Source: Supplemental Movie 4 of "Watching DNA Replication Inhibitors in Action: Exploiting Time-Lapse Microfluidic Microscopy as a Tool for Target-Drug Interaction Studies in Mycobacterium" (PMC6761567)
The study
The authors grow fluorescent reporter strains of Mycobacterium smegmatis in microfluidic chambers and film single cells before, during and after exposure to drugs that act on DNA replication: nalidixic acid (Ndx) and novobiocin, which target DNA gyrase, and griselimycin (GM), which binds the beta sliding clamp.

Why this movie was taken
To follow the chromosome and the replisome together under each drug. All cells carry HupB-EGFP (green, nucleoid marker) and DnaN-mCherry (red, beta clamp of the replisome). The blue background is probably the transmitted-light (DIC) image; its colour is not explained. Three panels: Ndx (left), novobiocin (middle), GM (right). Drug (10x IC50) is added at 300 min (+Ndx, +Novo, +GM) and removed at 600 min. Images every 10 min; the printed clock runs from 0 to 790 min. Scale bars 5 µm.

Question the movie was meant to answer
Do the nucleoid, the replisome signal and cell growth change during each drug treatment and after its removal, and do the three drugs differ?

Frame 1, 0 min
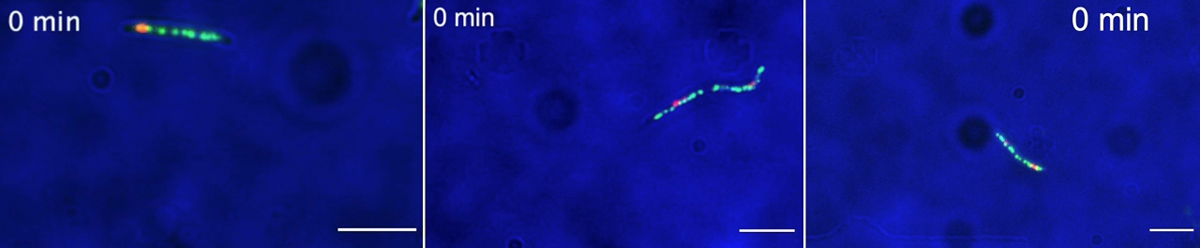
Each *M. smegmatis* rod packs its single circular chromosome into a nucleoid that the histone-like protein HupB binds and organises on a local scale (PMC10028186). HupB-EGFP covers the whole nucleoid as clusters of discrete foci (PMC5676037), so it shows how the DNA is arranged. The DnaN-mCherry beta clamp encircles DNA and tethers the polymerase; in *M. smegmatis* its foci appear at initiation and are dismantled at termination (PMC6056748). Gyrase removes the positive supercoils that build up ahead of the forks. The experiment will attack this machinery at different points: novobiocin blocks gyrase's ATPase, quinolones such as nalidixic acid trap gyrase on cut DNA, and griselimycin occupies the clamp's partner-binding pocket.

No drug is present yet, so these cells provide the baseline. HupB forms a string of bead-like clusters along most of each cell, as expected of healthy mycobacteria. Concentrated DnaN lies on the DNA, so the cells are probably replicating: toward one end in the Ndx and GM cells, and well inside one nucleoid in the novobiocin panel. There, a HupB-free gap separates two HupB strings; the second bends sharply and carries weaker DnaN at the bend, suggesting segregated chromosomes in sister cells or a cell nearing division. Growth cannot be judged from one frame.

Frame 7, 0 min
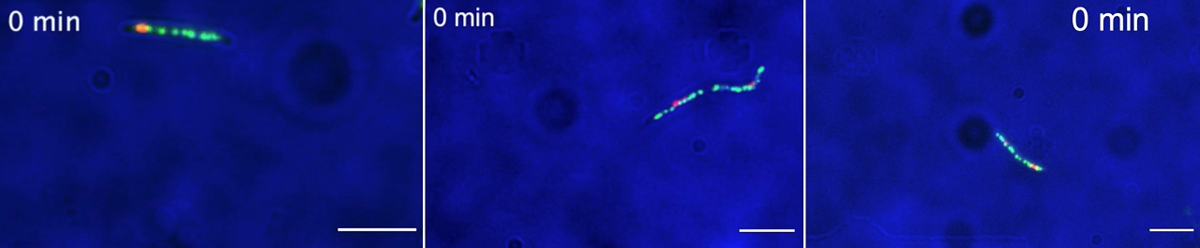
The cells have not moved on biologically: the clock still reads 0 min, so the unchanged HupB clusters and DnaN foci are the same time point and say nothing about whether replication or growth is stable.

The baseline can be read a little further using each panel's own scale bar. HupB-marked DNA spans roughly 5 to 7 µm in the Ndx and GM cells. In the novobiocin panel, the two nucleoids together span about 10 to 11 µm, each about as long as the nucleoid of a single cell elsewhere. This supports the earlier reading that two chromosomes have already separated there, in either a cell close to division or sisters still joined end to end. The HupB gap alone cannot show whether a septum has closed. The three lineages therefore probably start at different cell-cycle stages, so later differences in cell number will not all be due to the drugs.

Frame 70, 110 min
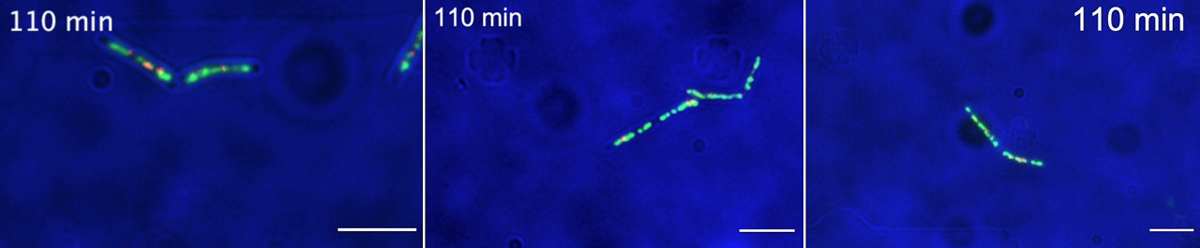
All three lineages are growing and replicating without drug. In the Ndx and GM panels, the cell bends sharply within the first 20 min and the HupB strings part at the bend. This fits V-snapping, in which septated *M. smegmatis* daughters break apart mechanically within milliseconds and stay joined at a hinge (PMC4999543). These two cells were therefore probably close to division at 0 min, with two chromosomes rather than one. In the novobiocin panel, HupB also parts at the bend that was present from the start, so the "pair" there is probably three cells.

HupB-marked DNA lengthens by about half in the Ndx and novobiocin lineages and by about two-thirds in the GM lineage. The inner ends of the novobiocin cells slide past each other by 90–110 min, confirming separate cells.

DnaN is changing asynchronously. Both Ndx sisters carry a focus from 10–20 min; each moves from the outer end inward, and the weaker one fades to a trace. The novobiocin panel's strong focus fades by 40 min, consistent with termination, and a new focus appears near that cell's outer end by 70–80 min. Drug-free loss and return of DnaN is thus part of the baseline.

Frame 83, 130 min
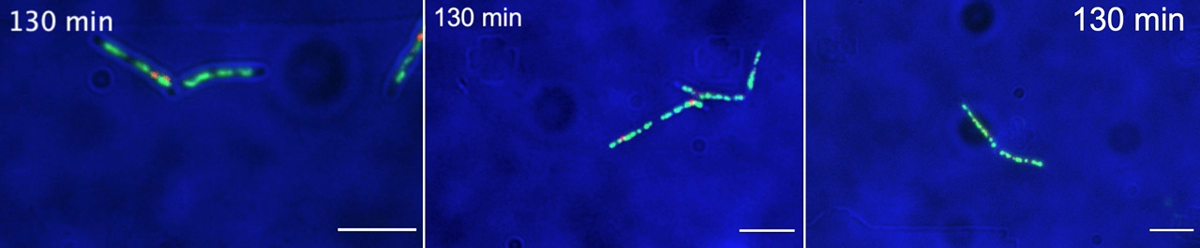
All three lineages are still growing drug-free, and the small changes fit an undisturbed cell cycle. The novobiocin-panel cells extend most clearly: the long cell's outer HupB end advances and its inner end slides farther past its neighbour, as expected when growing rods push against each other. In that neighbour, HupB stays parted across the sharp bend, supporting three cells in this group.

In the Ndx panel, the cell at the edge advances by just under 1 µm, while its neighbours barely shift. Its HupB-free pole and terminal HupB cluster move almost together, so most of this is probably a push from growth out of view.

DnaN remains dynamic. It stays concentrated near the inner end of one Ndx sister but is lost in the other, where it had been moving inward since the first minutes. It also weakens in the lower GM sister. Both losses are consistent with termination, although a focus shift could contribute. The long novobiocin-panel cell keeps the focus near its outer end. The HupB clusters show no compaction.

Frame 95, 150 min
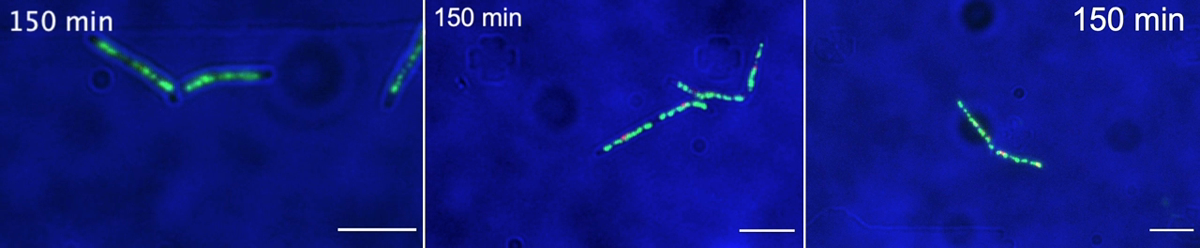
All three lineages keep elongating without drug. The middle Ndx cell pushes its free pole outward by roughly 0.5 µm, and its HupB string stretches with it. The long novobiocin-panel cell also extends its HupB by about 0.6 µm at its outer end. DNA therefore continues to spread as the wall grows, with no compaction. The edge Ndx cell advances about 0.7 µm, and its pole and terminal HupB cluster move together again, which supports a push from growth out of view.

In the Ndx pair, the DnaN near the inner end is gone by 140 min, while the HupB clusters are still sharp and the edge cell still shows DnaN. Defocus therefore does not explain this loss, which fits clamp unloading at termination. The edge cell's DnaN disappears at 150 min, when the focus visibly shifts and HupB blurs, so that loss is less certain. The long novobiocin-panel cell keeps a clear DnaN focus and the GM cells keep weak ones, which probably reflects continuing replication.

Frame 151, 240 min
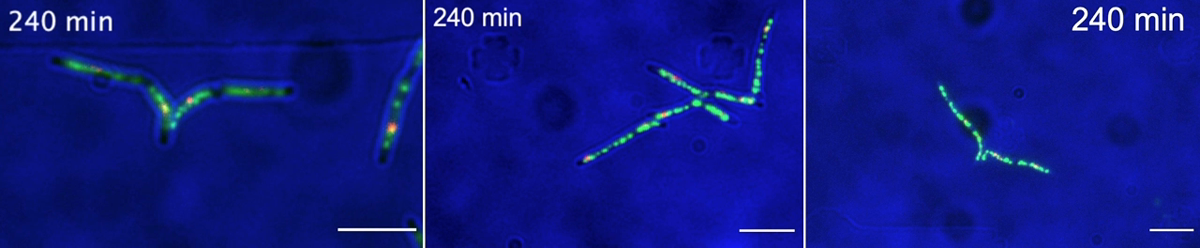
All three lineages grow through this drug-free interval, and replication becomes active again where DnaN had faded. HupB-marked DNA lengthens by about 40–50% in the Ndx sisters over 90 min, staying spread in clusters. Their inner ends, the new poles made at division, now lie side by side as short forks, as do those of the GM sisters. This suggests that new poles elongate as well as old ones, although pushing could contribute. The right Ndx sister's HupB parts near midcell by 180 min and a small notch lies there at 240 min, so it is probably nearing division. The novobiocin-panel cells slide farther past one another into a cross.

In the Ndx pair, DnaN returns only 20–40 min after it was lost: near the right sister's inner end at 160 min and its outer end at 170 min, and at both ends of the left sister by 180 min. The right outer focus is gone by 240 min. In other work, the gap between termination and the next initiation averages about 30 min (PMC6056748), so the loss fits a gap between rounds. Well-separated foci in one cell probably mark replisomes on two segregating chromosomes, or separated forks. The edge cell gains a strong focus by 210 min, and several novobiocin-panel cells show DnaN; the GM foci stay weak.

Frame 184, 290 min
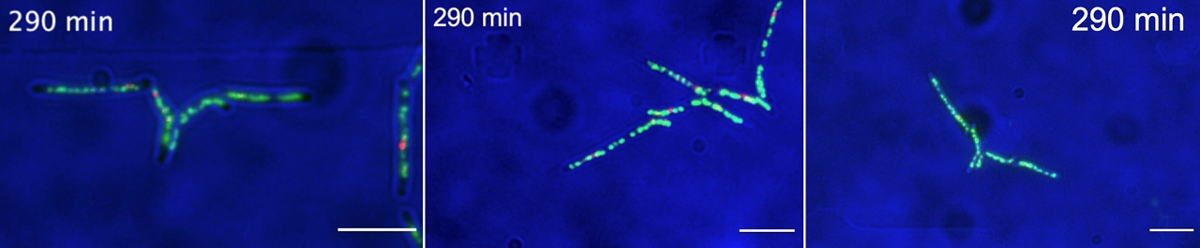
All three lineages keep growing without drug, and cells divide in every panel just before treatment. In the Ndx panel, both sisters divide: the right one shows a notch with a short DNA-free new pole at its HupB gap by 250 min, and the left one kinks at its gap by 260–280 min, fitting V-snaps. The left sister's daughters each carry DnaN near their new poles, so the well-separated foci seen earlier probably marked replisomes on two segregating chromosomes, not two forks of one. The edge cell also bends sharply at a HupB-free gap and swings upright, probably another V-snap, while its strong DnaN focus persists throughout, consistent with ongoing replication.

In the novobiocin panel, the long cell's HupB separates by about 250–270 min and the new ends slide alongside each other. DnaN fades at its outer end but strengthens in a neighbour. In the GM panel, both branches kink at HupB gaps by 280–290 min and small new ends begin to project, so these cells divide too; weak DnaN foci remain. Free ends advance about 1–1.5 µm in all three lineages. HupB stays beaded and extended, so drug will meet growing cells at different cell-cycle stages.

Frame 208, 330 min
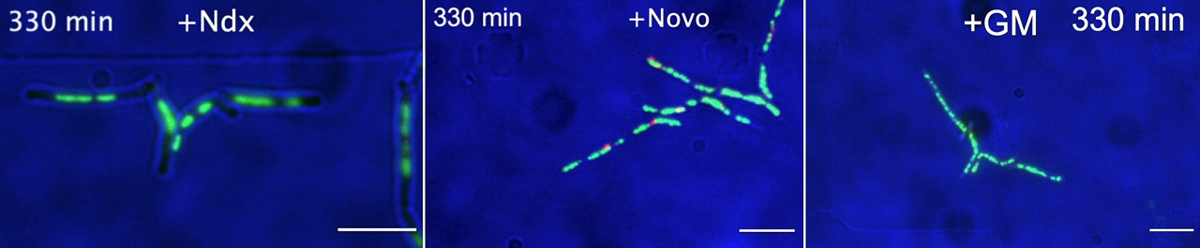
Nalidixic acid disrupts chromosome organisation, the replisome and growth within 10–30 min. In the Ndx panel, HupB beads merge into smooth rods by 310 min and then draw in from the poles: the left nucleoid shrinks from about 6 to 3.8 µm, and one curved daughter's DNA condenses into three lumps by 320–330 min. DnaN foci are largely lost by 310 min, and the edge cell's strong focus dims and is undetectable at 330 min. Loss across cells at different cycle stages argues against ordinary termination. Gyrase trapped on cut DNA probably blocks or breaks forks and releases clamps, while altered supercoiling, transcription or break repair could drive compaction. Outer poles advance only about 0.4–0.6 µm, nearly all by 320 min, leaving DNA-free ends.

Novobiocin acts differently so far: DnaN persists and strengthens in several cells, while HupB clumps only modestly. Clamps may remain on stalled or slowed forks, although new initiation is possible.

GM cells keep elongating with beaded HupB, and the daughters' new ends grow out at both junctions. Their weak DnaN foci, still present at 300–310 min, are no longer visible at 320–330 min. The clamp may have dispersed from forks, but such faint foci also vanished briefly before drug.

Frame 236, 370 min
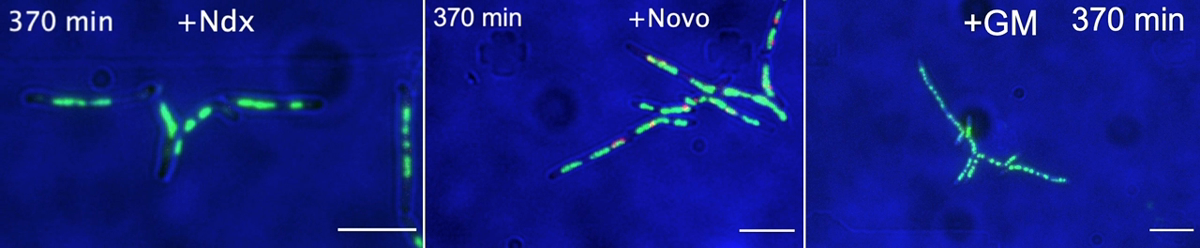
The three drugs now diverge. Nalidixic acid has stopped growth: the outer poles barely move over 40 min, and HupB remains in separate compact lumps with no recovery of strong DnaN foci, apart from a faint trace in the edge cell at 340 min. The nucleoid collapse that began by 310 min is therefore sustained, probably because trapped gyrase and DNA damage halt both replication and elongation. The sharper beads in the edge cell may partly reflect focus.

Under novobiocin, HupB gathers into thicker, smoother clumps while DnaN foci persist, now in several cells. The long cell's outer pole extends by up to 1 µm past DNA that hardly advances, leaving a HupB-free tip. Wall growth thus outlasts chromosome extension; clamps may be retained on stalled forks, though this movie cannot distinguish stalled from active replisomes.

Under GM, free ends still advance about 0.7–1.4 µm and HupB stays finely beaded. Short side arms lengthen at two junctions, probably new poles of recently divided daughters. Blocking clamp partners has not yet stopped growth. No discrete DnaN focus has returned since 320 min, which would fit loss of clamps from forks, although the foci were faint to begin with.

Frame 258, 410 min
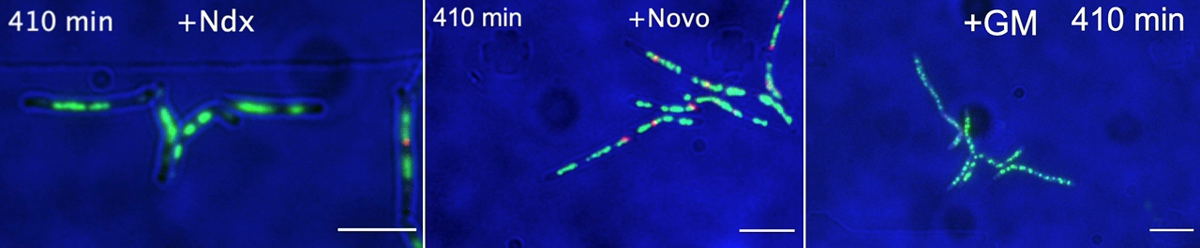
Growth now separates the three treatments more clearly. Under nalidixic acid, elongation is essentially stopped: outer poles hold their positions and HupB stays in compact lumps. The edge cell, however, regains a distinct DnaN focus at 400–410 min, between HupB lumps. This qualifies my earlier statement that foci had not recovered; the clamp may be reloaded at a repair site or restarting fork, but focus also shifts here, so it could have been out of plane.

Under novobiocin, growth is uneven. The long cell's outer pole barely advances, while a neighbour's free pole extends by over 1 µm. In that neighbour, the HupB-free gap before the terminal clump roughly doubles, so envelope growth is probably carrying separate DNA masses apart without the chromosome filling the space. DnaN foci persist, still consistent with clamps on stalled or slow forks.

Under GM, outer tips gain about 1 µm and side arms lengthen with HupB finely beaded, so growth and nucleoid spreading continue 110 min into treatment.

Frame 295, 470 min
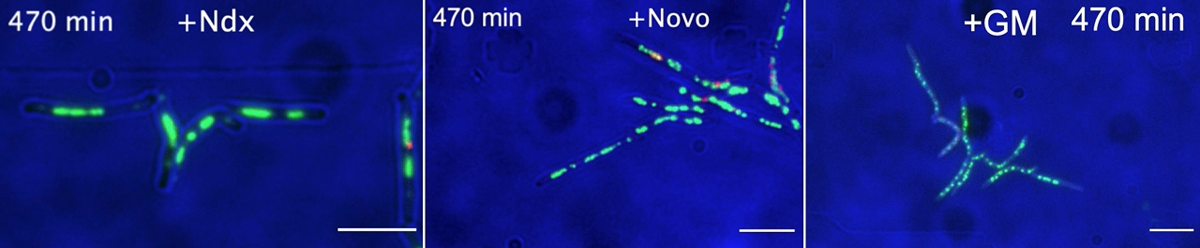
The treatments now differ less in whether the chromosome is disturbed than in how fast. Under griselimycin, poles still gain roughly 0.8–1.6 µm in 60 min, and new kinks in the upper branch by 430 min and the right-hand branch by 470 min show that division continues. HupB now fails unevenly. In the curved daughter at the upper junction, beads sink into a haze with diffuse DnaN from about 430 min, and the upper and right-hand tips carry only faint, diffuse HupB by 450 min, whereas bright beads still follow the lower pole. With too little new DNA made, some chromosomes probably can no longer fill the growing envelope, leaving mostly unbound HupB at the tips, though defocus could contribute. Clamp blockade therefore seems to act later than gyrase poisoning.

Under novobiocin, the long cell loses its DnaN focus between 440 and 450 min, so clamp retention is not indefinite there, although its pole still gains about 0.8 µm. DnaN persists or strengthens in neighbours, suggesting unequal fork fates.

Under nalidixic acid, growth remains arrested and HupB compact. The edge cell's DnaN disappears by 430 min and returns by 460 min, so stable replisome recovery remains unproven.

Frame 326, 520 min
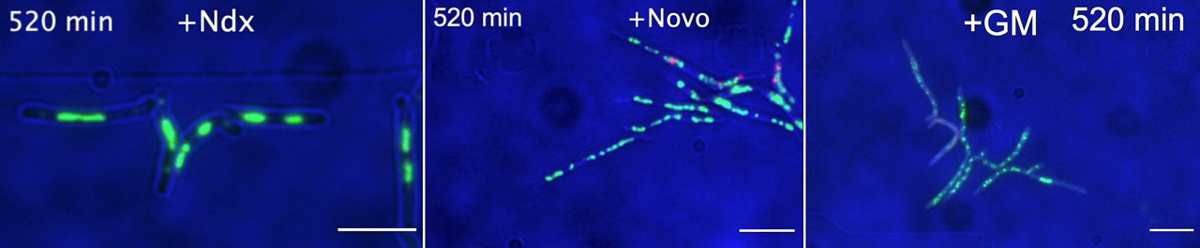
Griselimycin-treated cells now part ways from one another: the envelope still grows, but one chromosome loses its visible organisation. In the curved cell below the upper junction, HupB beads have faded by about 490 min, leaving a dim, even haze with relatively more diffuse DnaN. Its side arm nevertheless lengthens by roughly 1 µm, which argues against lysis. Unbound clamps and HupB dispersing from damaged or degraded DNA could explain this, though defocus may add to it. The lower outer pole advances about 1.5 µm with bright HupB close behind.

Under novobiocin, division goes ahead despite gyrase inhibition: the long cell notches at a HupB gap by 490 min, and by 520 min the two new ends slide past each other, as after a V-snap. Its outer pole gains about 0.8 µm. In one upper cell, HupB moves outward by about 1 µm while DnaN remains farther inside, so clamp loading still varies between cells.

Under nalidixic acid, arrest and compaction persist, yet in the curved cell the middle HupB lump slides toward the end lump and meets it by 520 min, so DNA still moves inside an arrested cell. The edge cell's DnaN is gone by 510 min, favouring transient clamp loading or focus shifts over replisome recovery.

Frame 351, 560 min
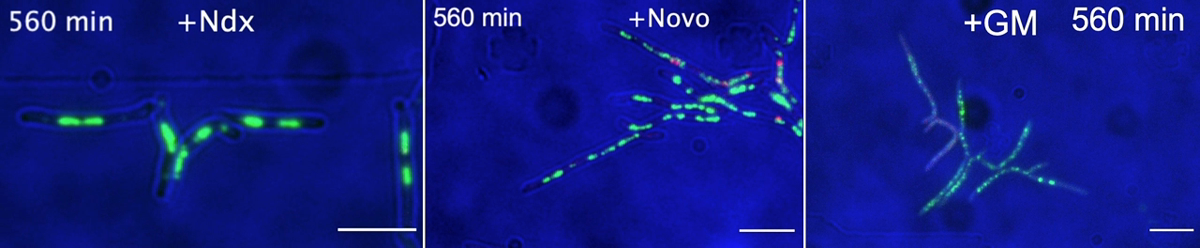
After more than four hours of treatment, the three states persist: arrested growth under nalidixic acid, uneven growth under novobiocin and continuing growth under griselimycin. In the Ndx panel, the envelopes hold their length, and DnaN is absent apart from a brief focus in the edge cell at 550 min. Compaction still deepens slowly: the left nucleoid, 3.7 µm long early in treatment, is now about 2.9 µm and has a two-lobed outline at 540–560 min. DNA is therefore still condensing inside arrested cells, perhaps through repair or continued loss of supercoil control; the lobes are not evidence of segregation.

Under novobiocin, the upper cell pushes its outer HupB out by about 1 µm while its DnaN focus hardly moves, and other DnaN foci persist. The long cell's HupB ends about 2 µm short of its outer pole, and the new end made at its recent division grows out as a HupB-free side arm, so the envelope extends beyond the DNA at both ends.

Under griselimycin, the lower and upright tips gain about 1 µm while the right-hand tip has nearly stopped. The curved cell stays dim, whereas the upper cell again shows HupB beads, so defocus probably exaggerated the diffuse HupB there.

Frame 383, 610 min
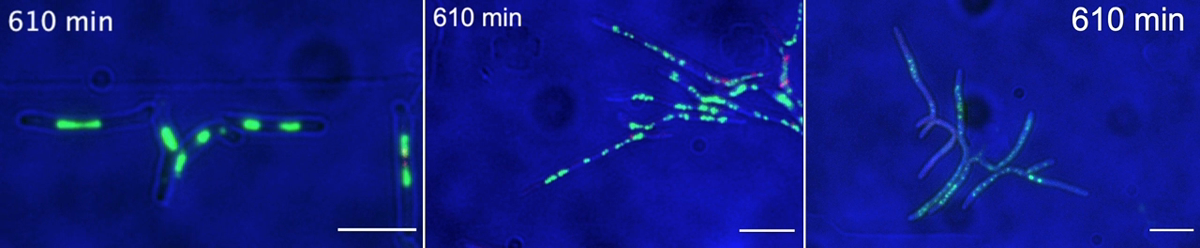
Ten minutes after drug removal, none of the three lineages shows clear recovery, as expected if bound drug and DNA damage take longer to clear than the medium. In the Ndx panel, envelopes hold their length and HupB stays in compact lumps. The left nucleoid, still about 2.9 µm long, switches between an even rod at 570–600 min and a two-lobed shape at 610 min as focus shifts, so neither is a reliable response to washout. The edge cell again shows weak DnaN between its HupB lumps, which could be clamp loading or the same recurring focus effect.

In the novobiocin panel, the long cell's outer HupB barely moves, while the upper cell extends slightly. That cell's DnaN focus, present throughout treatment, weakens at 590 min and is lost by 600 min, at the very end of drug exposure, while neighbours keep theirs. Clamp release from a terminating or collapsed fork is possible.

In the GM panel, the upright and lower tips gain roughly 1 µm but the right-hand tip has stalled, so growth has become uneven. The curved cell remains almost without HupB signal inside an intact outline, favouring chromosome disorganisation, chromosome loss or HupB depletion over lysis.

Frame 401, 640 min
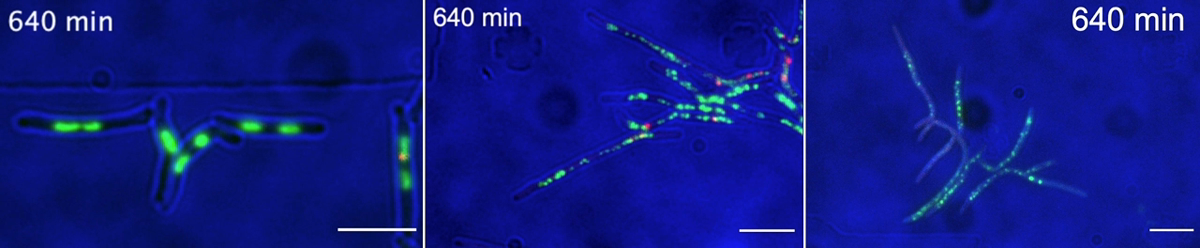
Thirty to forty minutes after washout, the gyrase-inhibited cells show DnaN again before the Ndx cells resume growth. In the Ndx panel, the edge cell's DnaN focus brightens at 620 min between HupB lumps, then weakens but remains through 640 min. This is steadier than its flickering during treatment and could reflect clamp loading at a restarting fork or repair site. It is one cell, however; the others show no DnaN, their poles hold, and HupB stays compact.

In the novobiocin panel, the long cell regains DnaN near its inner end, faintly at 610 min and clearly from 620 min. Novobiocin binds gyrase reversibly, so forks may be restarting or initiating. HupB looks more finely beaded, but focus also changes. Its outer HupB and pole advance about 0.5 µm, no faster than during treatment.

After GM, several tips gain roughly 0.5–1 µm, the right-hand tip remains stalled, and the curved cell stays nearly HupB-free, showing no recovery of its chromosome.

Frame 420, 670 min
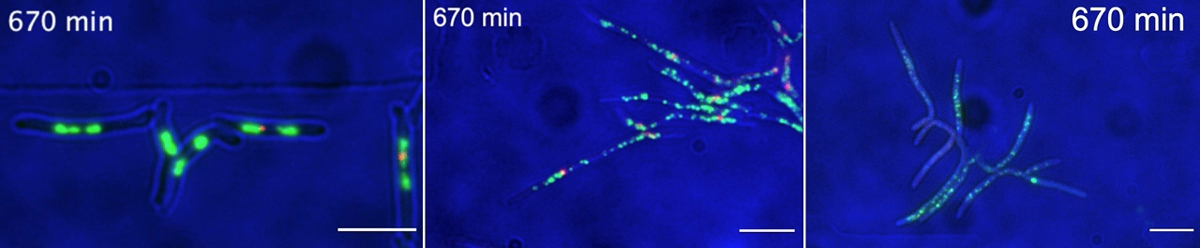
Seventy minutes after washout, clamp loading is spreading among the gyrase-inhibited cells. In the Ndx panel, the edge cell's DnaN focus strengthens at 650 min and stays between its HupB lumps through 670 min, too steadily for the earlier flicker. A neighbour gains a small focus between its own two lumps at 670 min. Clearing trapped gyrase and repairing DNA probably lets some forks restart, though DnaN could also mark repair synthesis. Poles still hold and HupB remains compact, so replisome reassembly apparently precedes growth here. The left nucleoid's shifting lobes are not decompaction.

In the novobiocin panel, HupB spreads into finer beads in several cells, the long cell gains DnaN within its outer HupB clump by 670 min, and the upper cell extends roughly 1 µm. Restored supercoiling could support both changes, although focus also shifts.

After GM, the upper tip gains about 0.7 µm, the right-hand tip stays stalled, and the curved cell remains nearly HupB-free, with no sign of chromosome recovery.

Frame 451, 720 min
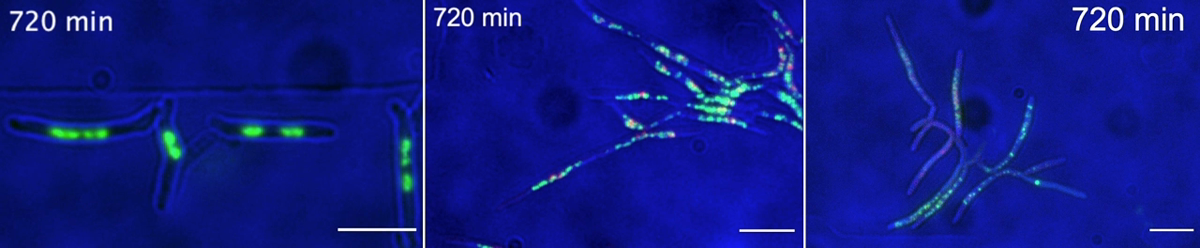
Removing nalidixic acid does not rescue every cell: one in the Ndx panel now probably lyses. The curved cell holds two bright HupB lumps at 710 min, but by 720 min both are gone and only a pale, ghost-like outline remains. Intact neighbours with bright HupB argue against defocus. Both lumps vanishing together suggests one shared compartment that lost its contents; a faint surrounding haze could be released HupB-EGFP. Unrepaired DNA breaks may have led to envelope failure, although the outline gave no clear warning. Other Ndx cells begin to recover: the cell beside the ghost pushes its free pole out by about 0.5 µm after 670 min, and the left nucleoid lengthens from about 3.1 to 3.8 µm. Yet the edge cell's DnaN is lost by 680 min and its neighbour's by 700 min, so my reading of spreading fork restart was premature.

Novobiocin-treated cells recover better: HupB extends along the long cell, more cells gain DnaN foci from 690 min, and its outer pole advances about 1 µm. Restored gyrase activity probably allows replication and DNA spreading to resume.

After GM, several tips still gain about 1 µm, but the right-hand tip remains stalled and the curved cell nearly HupB-free. DnaN begins to rise along the upright cell without forming a single focus.

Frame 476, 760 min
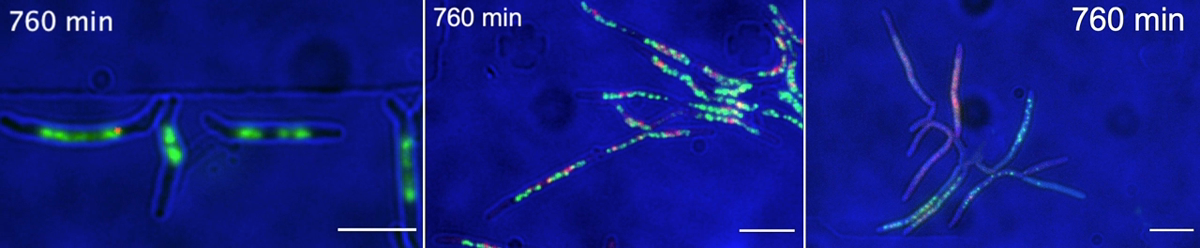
Surviving nalidixic acid-treated cells now recover visibly, and their chromosomes relax before the replisome reappears. HupB in the left cell lengthens steadily by about 40%, to 5.3 µm, and becomes less dense in its middle; the cell beside the ghost spreads its HupB by about a fifth and elongates by nearly 1 µm, counting both poles. The edge cell's HupB lumps also loosen. DnaN forms a focus at the left nucleoid's inner end only at 760 min. Gyrase release and break repair probably permit decompaction first, so my suggestion that replisome reassembly precedes growth does not hold here. The small cell between them stays compact, so recovery is uneven.

After novobiocin, the long cell extends its HupB outward by 1–2 µm, many cells gain DnaN foci, and a new notch at a HupB gap in the long cell by 760 min suggests another division, supporting resumed cell cycles.

After GM, damage instead spreads: the two upper cells lose most HupB beads while diffuse DnaN rises, roughly doubling in the upright one, and the right-hand cell's last bright HupB lump fades. Their outlines persist, suggesting delayed chromosome degradation or HupB loss, with clamps not organised into replisomes. The lower bundle keeps beads and also gains some DnaN, and its tips still extend.

